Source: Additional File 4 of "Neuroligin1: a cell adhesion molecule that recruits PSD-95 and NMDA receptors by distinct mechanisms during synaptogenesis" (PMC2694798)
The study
The authors culture rat cortical neurons on astrocyte monolayers and use live imaging, antibody labelling, artificial clustering of neuroligin and biochemistry to ask how the adhesion molecule neuroligin1 (Nlg1) relates to other postsynaptic proteins, around the time synapses begin to form.

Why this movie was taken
It belongs to the live imaging of two tagged proteins in the same young neuron. A neuron at 4 days in vitro was transfected with CFP-Nlg1 (shown green) and NR1-DsRed (an NMDA receptor subunit, shown red); overlap of the two appears yellow. In these experiments neurons were imaged 12–14 h after transfection. One panel, colour overlay of two channels taken one after the other, most likely by wide-field fluorescence with a 60× oil objective. The clock at top left reads hours:minutes:seconds; total imaging time is given as 28 min 35 s. The frame interval is not given for this file, and there is no scale bar. The paper does not identify the other bright objects in the field.

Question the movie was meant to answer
Where are Nlg1 and NR1 in the dendrites of a young neuron, and how does each behave over time?

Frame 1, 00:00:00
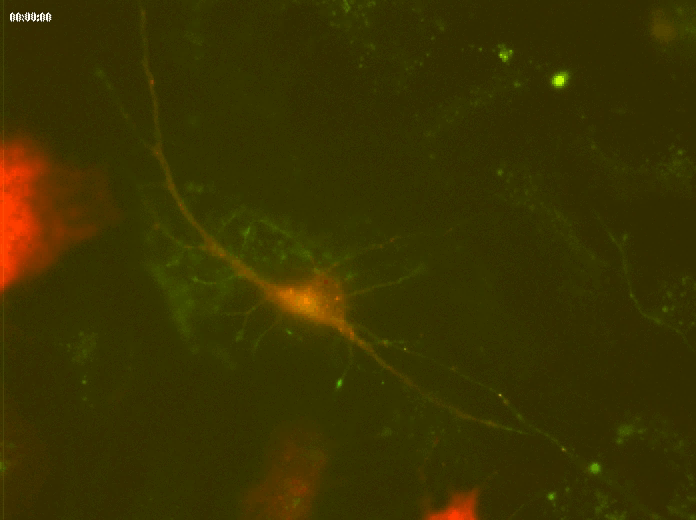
A cortical neuron at four days in vitro is building its dendrites and has probably made few mature synapses, while also producing two tagged postsynaptic proteins. Nlg1 is a transmembrane adhesion molecule that binds presynaptic neurexin across the cleft and can bind PSD-95 inside the cell. NR1 is the obligatory NMDA receptor subunit, and other work shows that much of it stays in the ER until it assembles with partner subunits; in young dendrites, mobile NR1 clusters travel on microtubules before synapses form. The experiment asks whether the two proteins share clusters and move together, or reach nascent contacts separately.

At this moment the soma holds the strongest mixed signal, probably newly made protein in the ER and Golgi. NR1 dominates the thick dendrites as a smooth pool with a few small puncta, including one far along the longest dendrite. Nlg1 is relatively more prominent in the fine side processes around the soma, one of which ends in a bright Nlg1 spot. A thin neurite on the opposite side carries a few puncta with both signals, candidate shared clusters, though overlap at this resolution does not prove a common complex. The intense NR1-channel bodies nearby are unidentified, and one still image cannot show which puncta are mobile.

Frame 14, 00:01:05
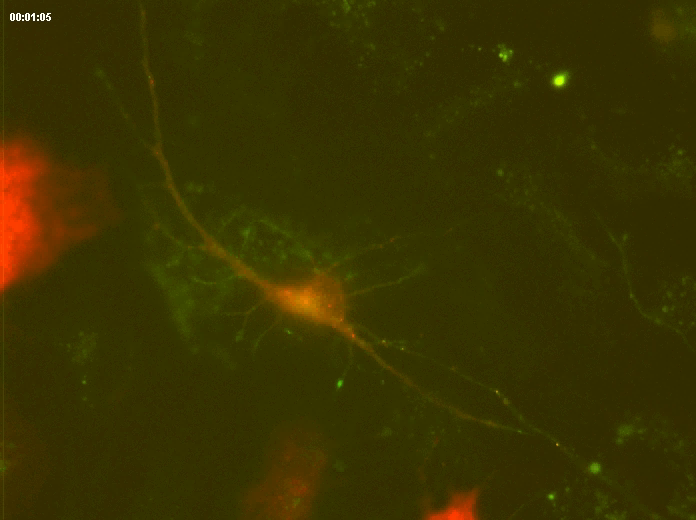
The thin neurite's candidate shared clusters are shifting slowly toward the soma. The two farthest mixed puncta have each moved a short distance inward, the outermost mostly within the first 45 seconds, and a nearer one has moved less. Both signals stay together through the move, which strengthens the case that Nlg1 and NR1 ride on the same structure, though it doesn't prove they bind each other. Several puncta moving the same way could mean retrograde motor transport, but a slight pull or slackening of the whole neurite could also carry them.

NR1 puncta in the soma also redistribute, and a distinct NR1-rich spot now stands out at the base of the adjoining thick dendrite. It may be a vesicle or endosome entering or leaving the dendrite, or one that has come into focus. The Nlg1 spot at the side-process tip and the far NR1 punctum hold position, so mobile and stationary pools coexist in this cell.

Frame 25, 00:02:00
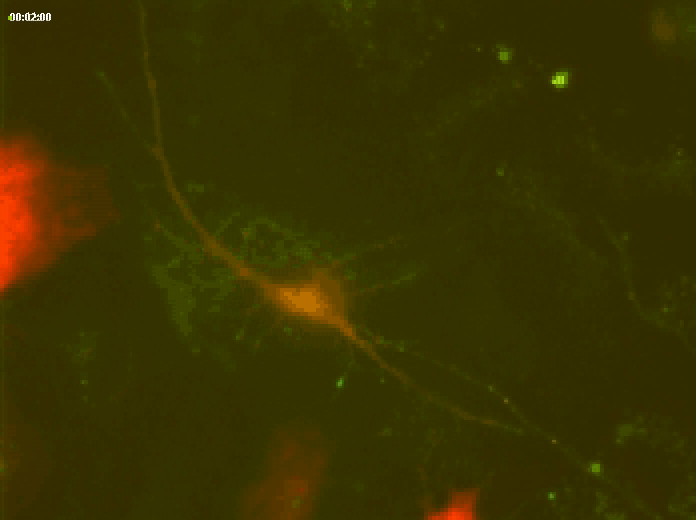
The thin neurite's Nlg1/NR1 puncta keep creeping toward the soma, but they no longer behave as one group. The outermost mixed punctum and one nearer the soma each shift a little further inward, while a punctum between them stays almost in place. That uneven behaviour makes a pull on the whole neurite less likely and favours carriers moving independently, probably vesicles with dynein engaged part of the time, since fast, sustained microtubule transport would have taken them much farther in a minute. Both signals still coincide in the moving puncta.

In the longest dendrite the two proteins probably part company. A small Nlg1-rich spot, beside the far NR1 punctum at 01:05, moves outward by about a third of the soma's length by 01:45, while the NR1 punctum stays put. So Nlg1 can travel without that NR1 cluster, and away from the soma.

The NR1-rich spot at the adjoining dendrite's base shifts slightly somaward by 01:35, and a smaller one becomes distinct just distal to it. The Nlg1 tip spot holds position. The loss of fine NR1 puncta at 02:00 reflects heavy image compression, not dispersal or internalisation.

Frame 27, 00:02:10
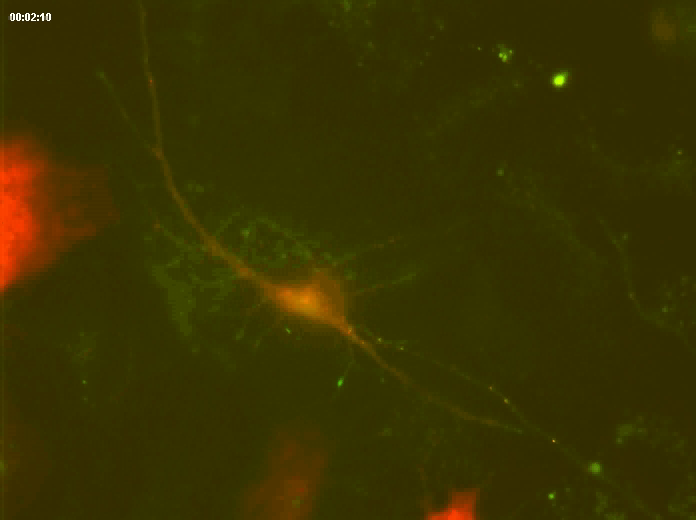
The neuron shows no clear redistribution of either protein over these ten seconds. The NR1 puncta that seemed lost at 02:00 are distinct again, in the soma, at the base of the adjoining thick dendrite and far along the longest dendrite. This supports the earlier reading that compression had hidden them and that the receptor pool neither dispersed nor was internalised.

The thin neurite's three outer mixed puncta hold their spacing and position, with Nlg1 and NR1 still coincident. Kinesin or dynein running continuously at typical speeds, around a micrometre per second, would probably have moved a carrier noticeably in this time. These clusters are therefore paused, or creeping too slowly to detect here. Either fits the small inward shifts seen over the first two minutes, and so brief a stop doesn't show that they are anchored at a contact.

At the dendrite base, NR1 lies in at least two small spots that also stay put, more like carriers waiting there than a stream being exported.

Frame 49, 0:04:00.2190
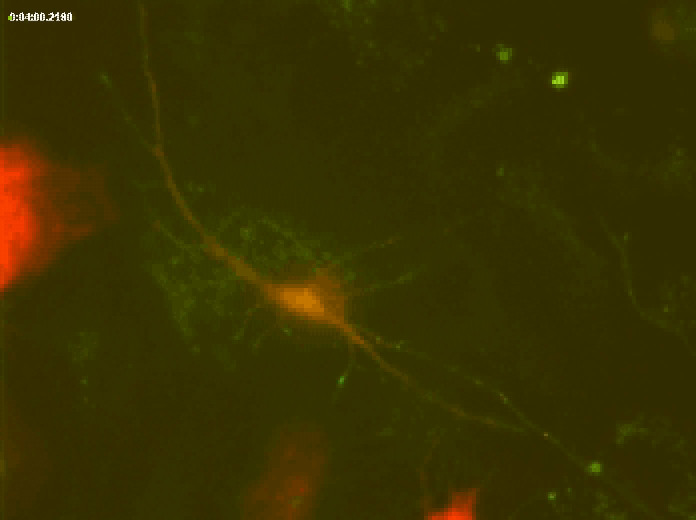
NR1 moves outward at the base of the adjoining thick dendrite. Its NR1-rich spot advances into the dendrite by about an eighth of the soma's length within ten seconds or so near 02:40, then pauses just behind a smaller spot that never moved. This short run away from the soma is the opposite direction to the thin neurite's traffic, as kinesin, or dynein on the mixed-polarity microtubules typical of dendrites, could produce.

On the thin neurite, the outermost Nlg1/NR1 punctum moves toward the soma again in a stop-and-go way. It barely shifts until about 03:35, then steps inward by roughly a tenth of the soma's length by 04:00. A dimmer mixed punctum nearer the soma moves at least as far, mostly after 03:30, while the bright one between them stays fixed, which again favours independent carriers over a pull on the neurite. Nlg1 and NR1 remain coincident until at least 03:35; coarse compression at 04:00 blurs their overlap and dims the NR1 puncta.

The far NR1 punctum creeps slightly somaward, so it isn't fully anchored. The Nlg1 tip spot also creeps a little toward the shaft.

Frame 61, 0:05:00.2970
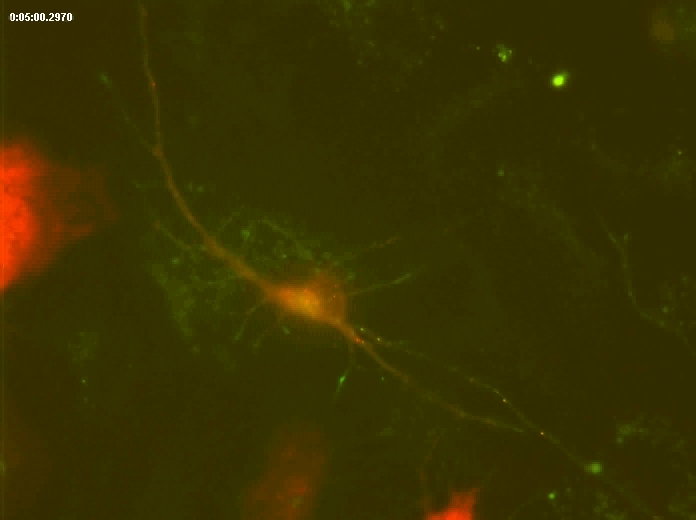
A carrier with both Nlg1 and NR1 probably runs along the thin neurite toward the soma, faster than anything seen so far. Two mixed puncta lie near the neurite's base. The outer one closes on its neighbour until they merge into one bright spot at about 04:30. They are faint for the next 20 seconds, but by 05:00 one punctum is at the same place and another lies closer to the soma. The simplest reading is that a dynein-driven vesicle passed a stalled one, covering roughly half a soma length in under a minute. A brief fusion and split, or an exchange of cargo, can't be excluded.

The outermost mixed punctum only creeps inward after its earlier step, and the bright middle one stays put, so mobility differs between clusters on one neurite. NR1 at the dendrite base is nearly paused after its outward run. The far NR1 punctum slips slightly back outward, undoing its earlier creep, so opposing motors may be pulling on it. The Nlg1 tip spot barely moves.

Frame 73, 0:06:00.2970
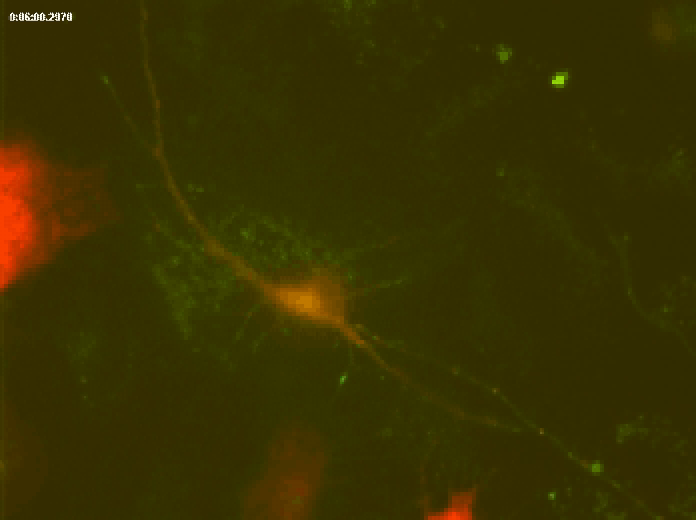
The NR1 punctum far along the longest dendrite is now moving toward the soma, by about a quarter of the soma's length, while the dendrite's branch point stays put. It advances in small steps through most of the minute. No clear Nlg1 signal goes with it, so NR1 may also travel in carriers with little or no tagged Nlg1. Intermittent dynein, or mixed motors on the mixed-polarity microtubules typical of dendrites, could drive it; having slipped outward just before, it has now reversed direction.

On the thin neurite the clusters swap roles. The bright middle mixed punctum, nearly still until now, moves inward mostly before 05:30 and then pauses, while the outermost hardly moves. Alternating turns like these argue further against a pull on the whole neurite and suggest each carrier engages its motors independently.

NR1 at the dendrite base stays largely paused through 05:50, and the Nlg1 tip spot moves only slightly toward its shaft. Coarse compression blurs puncta at 06:00, so their fading doesn't show protein loss.

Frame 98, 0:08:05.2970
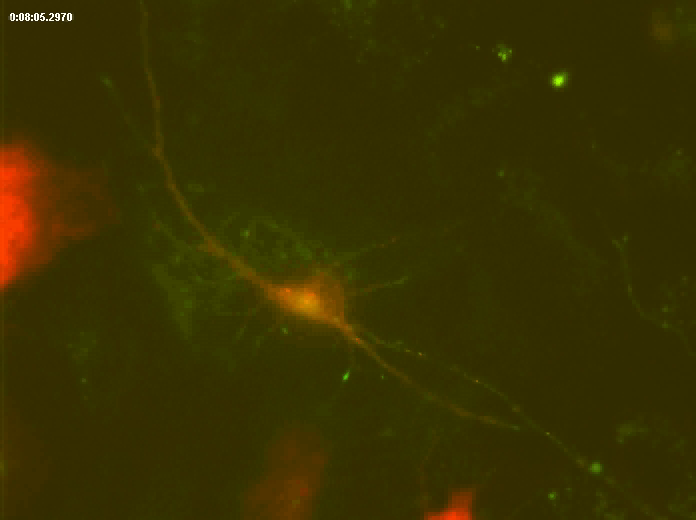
The thin neurite's Nlg1/NR1 clusters make their strongest inward runs so far, again one by one. The outermost punctum starts moving by 06:30, covers nearly half a soma length by about 07:25, then almost stops. A dimmer one nearer the soma covers a similar distance between about 06:20 and 06:55 before it is lost. Farther out, a small punctum just inside the stationary Nlg1-bright body waits, then moves inward from about 07:10, while a mixed punctum beside that body brightens briefly from 07:10 to 07:35 but stays where it is. Such short bursts fit intermittent dynein transport, with successive carriers following one microtubule route and perhaps bringing endocytosed protein from the distal neurite. The stationary neighbours argue against whole-neurite retraction. Moving puncta still appear mixed where resolved.

In the longest dendrite, a small Nlg1-rich spot now comes somaward toward the far NR1 punctum, which has paused and slips slightly outward. The two proteins therefore ride separate carriers there. NR1 remains at the adjoining dendrite's base. The Nlg1 tip spot drifts slowly toward its shaft, perhaps as the process shortens. The dimmer fine Nlg1 texture at 08:05 reflects compression.

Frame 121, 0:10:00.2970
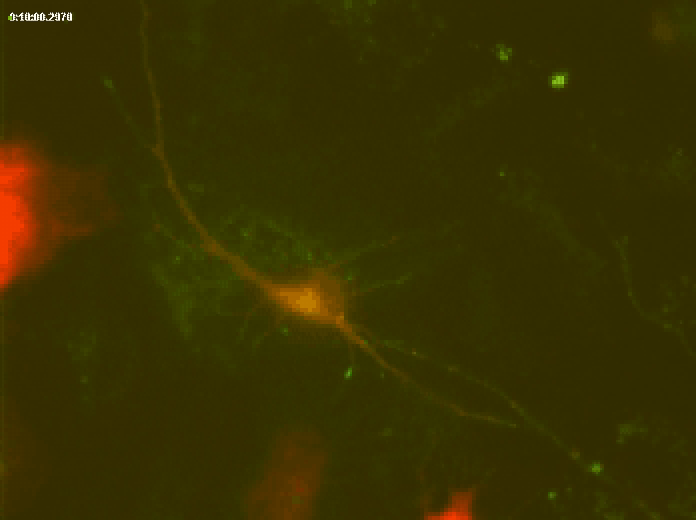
A carrier with both Nlg1 and NR1 probably arrives at the soma. A mixed spot becomes distinct near the thin neurite's junction with the soma at 09:25 and settles on the soma's edge by 09:50. It may be one of the carriers that had waited near the neurite's base, but the link isn't visible. At nearly the same time another mixed spot separates from the NR1-rich spot at the adjoining dendrite's base and moves a short way outward, so dendritic carriers move in both directions.

Farther out on the thin neurite, two more mixed puncta each run inward by roughly a third of a soma length, while the innermost clear one pauses and then shifts slightly. The punctum beside the stationary body creeps inward too.

In the longest dendrite, a small Nlg1-rich spot now lies on the soma side of the far NR1 punctum by 08:30, having probably passed it. Nearer the soma, NR1 flickers in a fine side process from 08:25. A shaft spot brightens at the same time without moving, so entry from the shaft isn't shown. The Nlg1 tip spot keeps drifting toward its shaft, which weakens any idea of tethering.

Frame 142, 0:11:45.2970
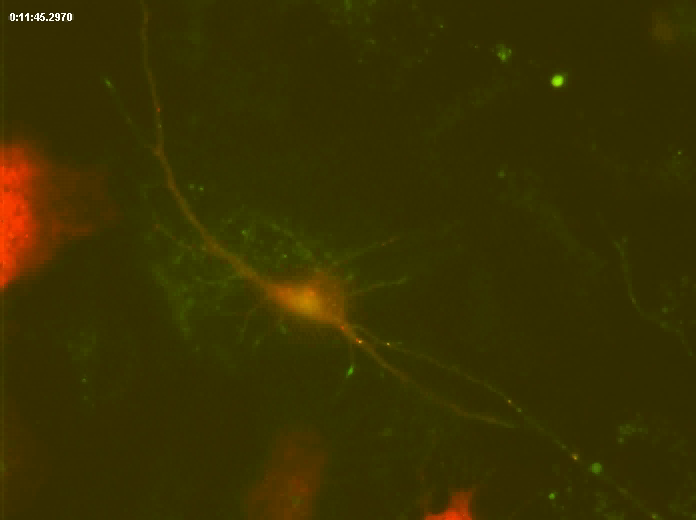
A carrier with both Nlg1 and NR1 runs along the thin neurite toward the soma, about a third of a soma length. It starts slowly, moves fastest from about 10:35 to 11:10, then nearly stops. Nlg1 and NR1 stay together throughout, as expected if intermittent dynein pulls one vesicle. At the adjoining dendrite's base, the mixed spot that had moved outward from the NR1-rich spot comes back, and the two can't be separated by about 10:40, leaving a brighter mixed spot that persists. This out-and-back trip fits a carrier pulled both ways on the dendrite's mixed-polarity microtubules. The two may simply lie side by side, or fuse as endosomes do; overlap at this resolution can't separate these.

The mixed spot at the soma's edge stays near where it arrived. On the thin neurite, the punctum just inside the stationary body resolves as mixed and hardly moves, and the next pair inward barely shifts. Motion thus remains specific to individual carriers. NR1 also persists near the end of an Nlg1-containing side process, and the far NR1 punctum creeps only slightly. The Nlg1 tip spot continues its slow drift toward the shaft.

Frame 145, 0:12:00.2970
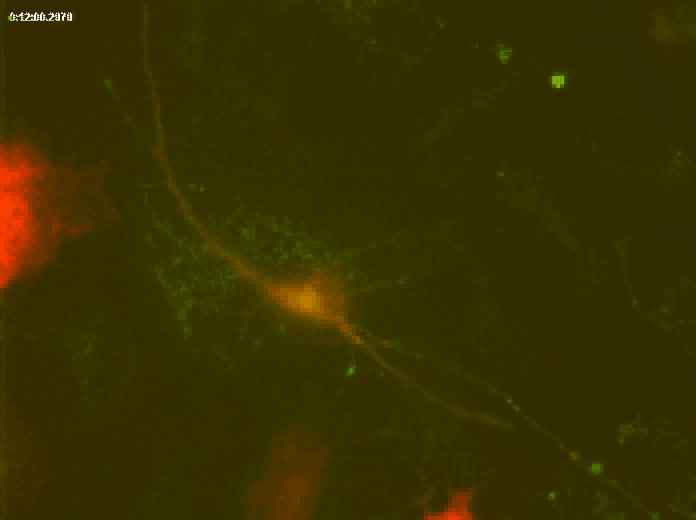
Neither protein clearly redistributes over these 15 seconds. On the thin neurite, the mixed Nlg1/NR1 puncta hold their positions through 11:55, including the carrier that ran inward before 11:10. That carrier has now been nearly still for more than 40 seconds, so its run was a burst followed by a real pause, as expected if its motors engage only intermittently or the vesicle is briefly held on the track.

The bright mixed spot at the adjoining dendrite's base also stays put. At 11:55 it looks slightly elongated, perhaps two adjacent puncta, which would favour carriers lying side by side there over fusion, but the difference is close to the resolution limit. The far NR1 punctum and the Nlg1 tip spot show no visible shift in so short a time, and NR1 is still present near the end of the Nlg1-containing side process at 11:55. The puncta fade together at 12:00 because of compression, so this isn't evidence of dispersal or internalisation.

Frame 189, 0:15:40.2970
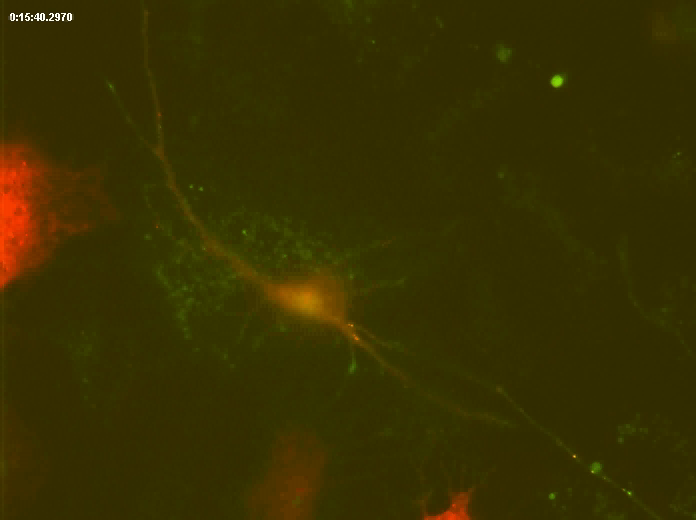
A pair of Nlg1/NR1 carriers probably completes the trip along the thin neurite to the soma's edge. One waits near the neurite's base while a second comes in behind and reaches it at about 13:35. They then travel almost together, at times resolved as two spots, and cover nearly half a soma length by 15:40. The mixed spot at the adjoining dendrite's base stays put, so they passed along their own route. Delivery like this fits intermittent dynein transport, perhaps returning protein for recycling or degradation, though its fate isn't visible. Farther out, one mixed punctum steps inward before about 13:50 and nearly stops, and an Nlg1-rich mixed punctum runs in from the distal neurite by about half a soma length between 14:00 and 15:20, then pauses.

The far NR1 punctum reverses direction: it slips outward after about 12:15, then moves somaward after 13:20, past its starting place. The small Nlg1-rich spot just ahead of it, and the branch point, stay nearly still, which supports separate carriers.

The Nlg1 tip spot is drawn out toward the shaft and keeps drifting that way, so its process is probably shortening, although a focus change could alter its shape.

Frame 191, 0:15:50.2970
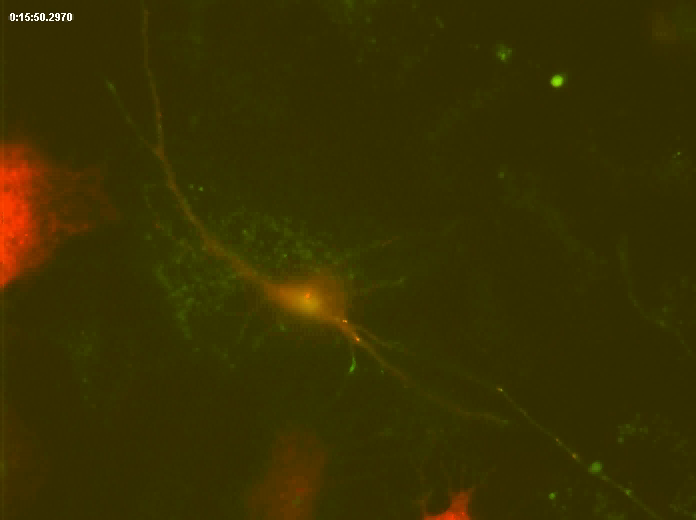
The inbound Nlg1/NR1 carrier keeps moving into the soma's edge, advancing by about a tenth of a soma length in ten seconds, with most of the step after 15:45. The NR1-rich mixed spot at the adjoining dendrite base hardly moves, so the gap between them widens. This strengthens the view that the carrier has its own motor activity, probably dynein, while the base cluster stays paused or held.

An NR1-rich punctum also becomes distinct over the soma by 15:45 and is clearer at 15:50. It could be a receptor-containing endosome or Golgi-derived carrier, but it appears too far from the inbound carrier to be that carrier arriving, and a change in focus or compression could have revealed it.

On the distal thin neurite, a second punctum stands out just soma-ward of the mixed one, while a spot farther out fades. Short inward hops could explain this, but so could brightness changes. The side-process Nlg1 spot remains elongated, so its altered shape persists.

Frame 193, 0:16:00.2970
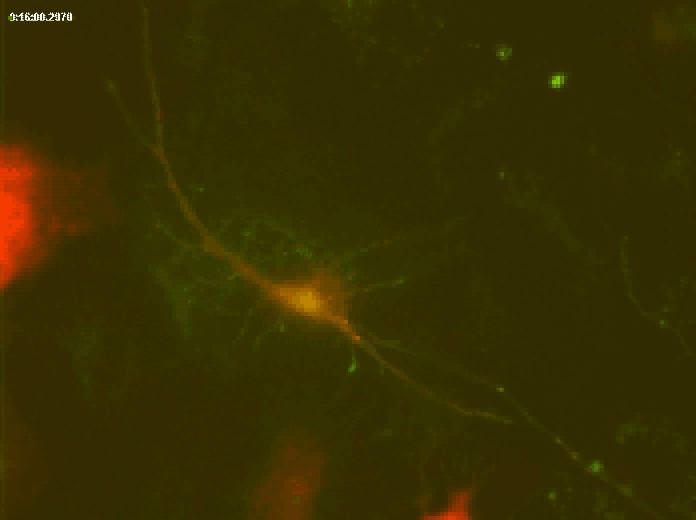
Neither protein clearly redistributes over these ten seconds. The inbound Nlg1/NR1 carrier has probably paused at the soma's edge, because a weak mixed signal remains where it stood at 15:50, with the gap to the dendrite-base cluster about the same. If so, its advance was another short burst, as expected when dynein engages only part of the time, although coarse compression at 16:00 leaves its exact position uncertain.

The dendrite-base cluster holds still, as do the mixed puncta on the thin neurite, so those carriers remain paused or held. Nlg1 stays concentrated at the end of the side process below the dendrite base, consistent with a local pool there, but its elongated shape can't be judged at this resolution. The NR1-rich punctum over the soma and much of the fine Nlg1 texture around it are no longer distinct; compression blurs both, so their loss doesn't show fusion, dispersal or internalisation.

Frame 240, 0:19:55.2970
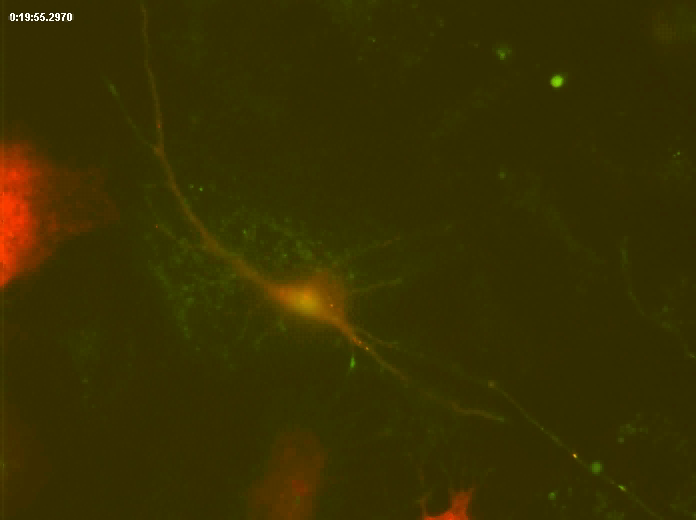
A mixed Nlg1/NR1 carrier makes the longest inward run so far on the thin neurite, more than a full soma length. It creeps until about 17:00, moves fastest from then to 17:40, pauses, and by about 19:40 catches the innermost clear mixed punctum, which has crept in by only a tenth of a soma length. Intermittent dynein fits this. A fainter NR1-rich spot probably moves the other way, outward, until about 17:00 and crosses its path, so traffic isn't wholly one-way. The brightest mixed punctum beside the stationary body holds still.

The adjoining dendrite's distal end retreats slightly somaward; its dimmer middle stretch may be out of focus. At its base several small spots resolve, and one has started outward by 19:55. The carrier at the soma's edge is still there at about 18:40 and gone by 19:15. NR1 spots lie deeper over the soma, but one was already there at 18:15, so they don't show its entry.

In the longest dendrite, the Nlg1-rich spot leaves the NR1 punctum behind and runs somaward past the branch point by 18:00; the NR1 punctum follows only partway, after 19:00. The Nlg1 tip spot becomes more compact as it drifts closer to the shaft.

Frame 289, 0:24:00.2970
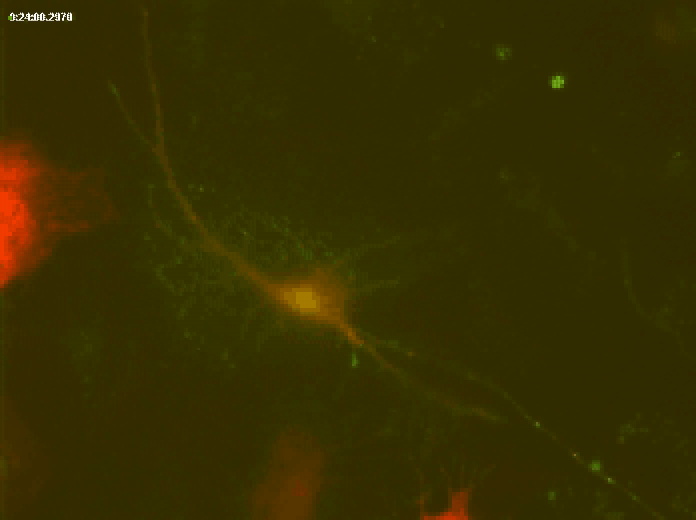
The innermost Nlg1/NR1 punctum on the thin neurite now travels more than a soma length inward, ending near the neurite's base by 24:00. It looks blurred on the way, so this stretch probably lies out of focus, but the punctum moves continuously while a mixed punctum near the stationary body stays exactly fixed. Carrier transport, probably by intermittent dynein, explains that better than a pull on the neurite. Behind it, smaller mixed puncta keep stepping inward: one advances by about half a soma length by 21:30, and others gather in the stretch just soma-ward of the fixed cluster. That cluster may be held at a contact or be a trapped endosome. Farther out, the Nlg1-bright punctum takes short inward steps, one just before 22:00, then pauses.

At the adjoining dendrite's base, the mixed spot that had moved outward returns by about 21:00. Another mixed spot becomes distinct nearer the soma by 22:20, so small carriers collect there without clearly merging. The dendrite's end shifts slightly further somaward.

The far NR1 punctum and the side-process NR1 spot hold still, and the Nlg1 tip spot's drift slows. Puncta fading at 24:00 is compression.

